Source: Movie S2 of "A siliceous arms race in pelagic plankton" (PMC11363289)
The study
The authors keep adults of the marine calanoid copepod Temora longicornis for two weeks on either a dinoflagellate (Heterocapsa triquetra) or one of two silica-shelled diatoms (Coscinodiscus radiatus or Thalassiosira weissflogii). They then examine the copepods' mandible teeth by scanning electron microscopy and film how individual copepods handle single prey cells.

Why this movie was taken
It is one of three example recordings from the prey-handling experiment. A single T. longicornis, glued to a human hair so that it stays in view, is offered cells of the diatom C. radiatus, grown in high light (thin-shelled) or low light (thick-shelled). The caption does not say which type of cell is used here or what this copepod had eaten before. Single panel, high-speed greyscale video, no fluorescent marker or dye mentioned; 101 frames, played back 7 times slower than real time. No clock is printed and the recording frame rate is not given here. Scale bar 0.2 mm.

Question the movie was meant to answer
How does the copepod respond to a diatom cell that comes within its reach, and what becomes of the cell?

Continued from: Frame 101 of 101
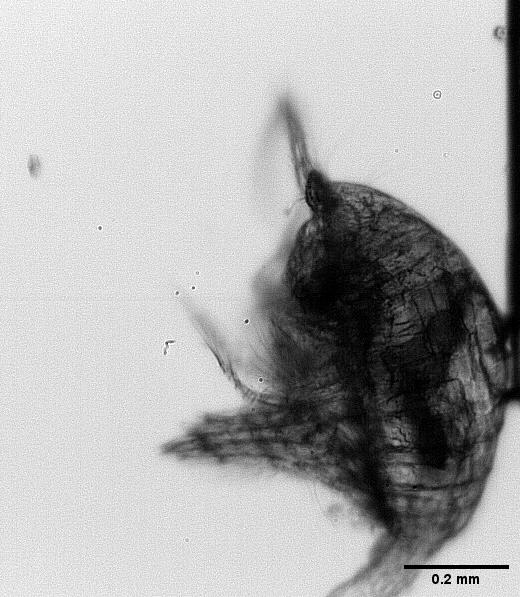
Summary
The copepod draws water and particles past its mouth by beating its head appendages, while setose limbs can screen and redirect what arrives. No clock is shown, so times are frame numbers. In frames 1–5 the feeding current brought a defocused particle, probably a *C. radiatus* cell, toward the head. The copepod then kicked: it prepared in frame 6, swept its swimming legs tailward in frames 7–8, and returned them in frames 9–11 as the hair recoiled. The particle stayed untouched and kept coming as feeding resumed. At frames 16–17 it reached the probable maxilliped, the mouthpart setae flung outward and the leg bundle splayed. In frames 18–19 the particle reversed headward and apparently moved toward the body as the maxilliped closed, and by frame 20 it could not be distinguished. The limbs then kept a mostly antiphase beat of about 3.5 frames to frame 101, apart from one prolonged cycle with a headward leg tilt at frames 38–43. A smaller speck entered the feeding space at frames 49–51 and probably left behind the legs at 53–57. The antennule bent repeatedly from frame 51, with no second kick. Another possible prey cell was drawn in from offshore at frames 99–101.

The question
The movie answers the question partly. The copepod's response is fairly clear: it drew the particle in (frames 9–15), changed limb and leg posture when the particle came alongside the probable maxilliped (16–17), and probably swept it toward the mouth (18–19). The kick at frames 6–8 came before any visible contact, so its link to this particle is uncertain. The authors' legend states that the copepod ingests a *C. radiatus* diatom in this recording. The frames fit that but do not show it: the particle was lost among overlapping limbs by frames 20–21, no crushing or swallowing can be seen, and no released cell is visible through frame 101. In the authors' companion recording of a rejected *C. radiatus*, a cell-sized body comes into view on the dorsal side after handling, so an exit hidden behind the body could be missed here too. The particle measured about 20–25 µm, slightly smaller than the cells in that recording. Shell thickness cannot be judged.

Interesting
1. The copepod kicked while a particle approached, then apparently captured it (frames 6–19). Incoming prey may first trigger escape, or the kick may have been spontaneous. Confidence is high for the sequence and low for the cause. Many approaches could be compared with particle-free controls, using inert beads and live cells.

2. The copepod treated two particles differently. The larger one reversed direction beside the closing maxilliped without a visible grip (frames 17–19) and did not come out, while a smaller elongated speck that reached the same place probably passed through and left behind the legs (49–57). Limb-driven flow may move selected prey inward, with size or taste deciding. Confidence is moderate, because the first particle was faint and the speck was briefly hidden. Faster filming from two angles with flow tracers and particles of graded size would test this.

3. The antennule bent near frames 52, 66, 79–80 and 92, about once every four feeding beats, yet not at all between frames 10 and 50. The first bend coincided with the speck's arrival. The bends could be grooming, handling-related or sensory movements. Antennule bends also occur in the authors' two companion recordings, so they are not specific to ingestion or rejection. Confidence is high for the spacing but low for function or coupling, and coarse frame sampling could distort the apparent beat. Longer recordings at higher frame rates, with and without prey, would test whether the two rhythms stay locked.

